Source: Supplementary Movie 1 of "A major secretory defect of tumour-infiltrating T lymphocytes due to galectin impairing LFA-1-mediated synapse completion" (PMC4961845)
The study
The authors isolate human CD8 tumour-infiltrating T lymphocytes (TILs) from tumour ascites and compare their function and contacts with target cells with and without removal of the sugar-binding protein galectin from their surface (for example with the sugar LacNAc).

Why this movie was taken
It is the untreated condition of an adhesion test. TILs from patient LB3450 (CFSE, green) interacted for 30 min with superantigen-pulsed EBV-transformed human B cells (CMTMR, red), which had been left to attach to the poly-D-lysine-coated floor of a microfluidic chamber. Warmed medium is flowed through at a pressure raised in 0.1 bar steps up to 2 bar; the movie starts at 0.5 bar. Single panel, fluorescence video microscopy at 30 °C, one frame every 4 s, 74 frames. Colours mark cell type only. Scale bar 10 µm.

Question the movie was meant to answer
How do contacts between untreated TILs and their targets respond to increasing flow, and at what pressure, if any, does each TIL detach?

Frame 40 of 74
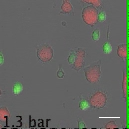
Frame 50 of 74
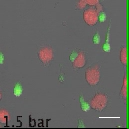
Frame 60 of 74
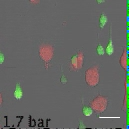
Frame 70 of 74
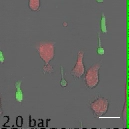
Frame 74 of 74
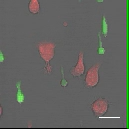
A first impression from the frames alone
A target B cell's upstream edge appears to spread against the flow as its downstream side trails material. Frames: between about 1.5 and 1.8 bar this round B cell becomes a broad, flat-fronted shield. By eye, its upstream edge ends about 2 µm further upstream than at frame 48, with a faint CMTMR skirt on that side by frames 67-74, while a string trails downstream. A small floor particle nearby stays put, which argues against stage drift. Drag should push an edge downstream, so an upstream advance needs spreading, flattening or crawling. Established knowledge: lymphocytes using LFA-1 on ICAM-1 can crawl upstream under shear. Inference: the B cell may be polarising in the flow, with a broad front and a uropod-like rear. Collapse of the cell's height onto the floor is the plainer alternative. The notes describe only the string.

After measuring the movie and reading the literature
One B cell's edge seems to creep upstream
In one of four B cells measured, the flow-facing edge ended about 2.6 micrometres further upstream as flow rose, but most of that shift happened in two single frames when the microscope was refocused, so active spreading against the flow is not shown.

The tests that would decide this cannot be run on the movie: there is no actin label, z-stack, inhibitor or fixed-focus control. The test that could be run mostly went against the claim.

One target B cell loses its partner and its attached T cells and then, as pressure rises, changes from round to shield-shaped, with a faint upstream rim and a neck ending in a downstream foot. Its upstream edge ends about 2.6 µm further upstream than at frames 50-52, by three thresholds, while a floor particle stays still. This lasting shift is seen in 1 of 4 B cells measured here, and in 0 of 3 in the LacNAc movie after its stage drift is allowed for.

Most of the shift is made in two single frames, 53 and 64, when the focus was changed. Two of three neighbours step upstream in the same frames by similar or larger amounts, as structures near the floor come into view. Between refocusings the cell drifts downstream, then upstream, then hardly at all, and the sum over frames 42-74 is about zero. No early frame has the late focus.

Two facts resist a pure artefact. During frames 53-63 the edge moves 0.6-0.7 µm upstream at two thresholds while 3 of 3 neighbours move downstream; at the fixed threshold it is 0.35±0.21 µm, not significant. And at frame 64 the cell's area grows 36%, against 2-8% for neighbours, so its outline at that depth really is wider. The rim is just detectable at 61-63, before refocus, and the foot grows from about frame 49.

What is seen is a shape change with a foot, and an edge shift dominated by refocusing. That the cell is passively drawn out and flattened is my inference; active spreading is possible but unlikely on these data.

The paper prints this cell in Fig. 4a without comment; Supplementary Fig. 10 covers only T-cell attachment and forces, and cells are modelled as rigid spheres. The nearest paper opened shows mouse marginal zone B cells crawling up flow on ICAM-1; a general model predicts flow-facing spread fronts. All that would be new is one human EBV-B cell doing so on poly-lysine. B cells alone under ramped flow, at fixed focus and with actin inhibition, would settle it.

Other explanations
1. Active upstream spreading or crawling, about 15%. For: 0.6-0.7 µm advance at 53-63 at two of three thresholds, opposite to 3 of 3 neighbours; left skirt just detectable at 61-63 before refocus. Against: not significant at the fixed threshold; within-focus drift sums to about zero over 42-74; little advance after 66; poly-D-lysine rather than ICAM-1 floor; 1 cell. Tests needed and not possible here: actin label or inhibitor, z-stack, B cells alone at fixed focus.
2. Upstream edge shift wholly a focus effect, with shape change confined to the downstream foot, about 23%. For: refocus steps in T and 2 of 3 neighbours; summed within-focus drift about zero. Against: T's area jump and its opposite drift at 53-63.
3. Residue of the departed partner, about 3%. Partner sat upstream until about 31, but skirt signal is about 0 at 33-60.
4. Stage drift, below 1% (fixed particle).

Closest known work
Nearest, PMC5741619 (opened): murine marginal zone B cells migrate up flow on ICAM-1 (3-10 dyn/cm2). Same: B-lineage cell and flow direction. Differs: many tracked cells over 30 min, versus 1 human EBV-B cell, an edge shift over about 100 s, poly-lysine, about 20 dyn/cm2.
PMC10651737 (opened): review; broad adherent front upstream, detached rear as wind vane. Differs: here the downstream foot stays in place and no migration is shown.
PMC10265991 (opened): model in which shear turns the leading edge into the flow and increases spreading, citing increased spreading in real cells; non-motile vesicles mostly go downstream.
PMC6527389, PMC13741953 (not opened; abstracts): T cells and KG-1a cells go upstream on ICAM-1.
Left as new, if real: an EBV-B cell spreading upstream on poly-lysine; none found in checks.

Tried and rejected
First particle window missed the particle; corrected in a check. Neighbour edges in a check were unstable; replaced. First movie 2 boxes clipped cells; redone in a check, where tracks C, F and G merged or were lost and the main-movie run was clipped, so none is used. Movie 2 motion was first read without drift; the floor dot shows that B's movement is mostly drift. Automatic search for static features was dominated by cell edges and is not used. Frames 39-41 as a focus match for 64-66: rejected. My earlier wording that the neighbours' refocus steps largely revert was too strong: the steps persist and are offset by their downstream motion.

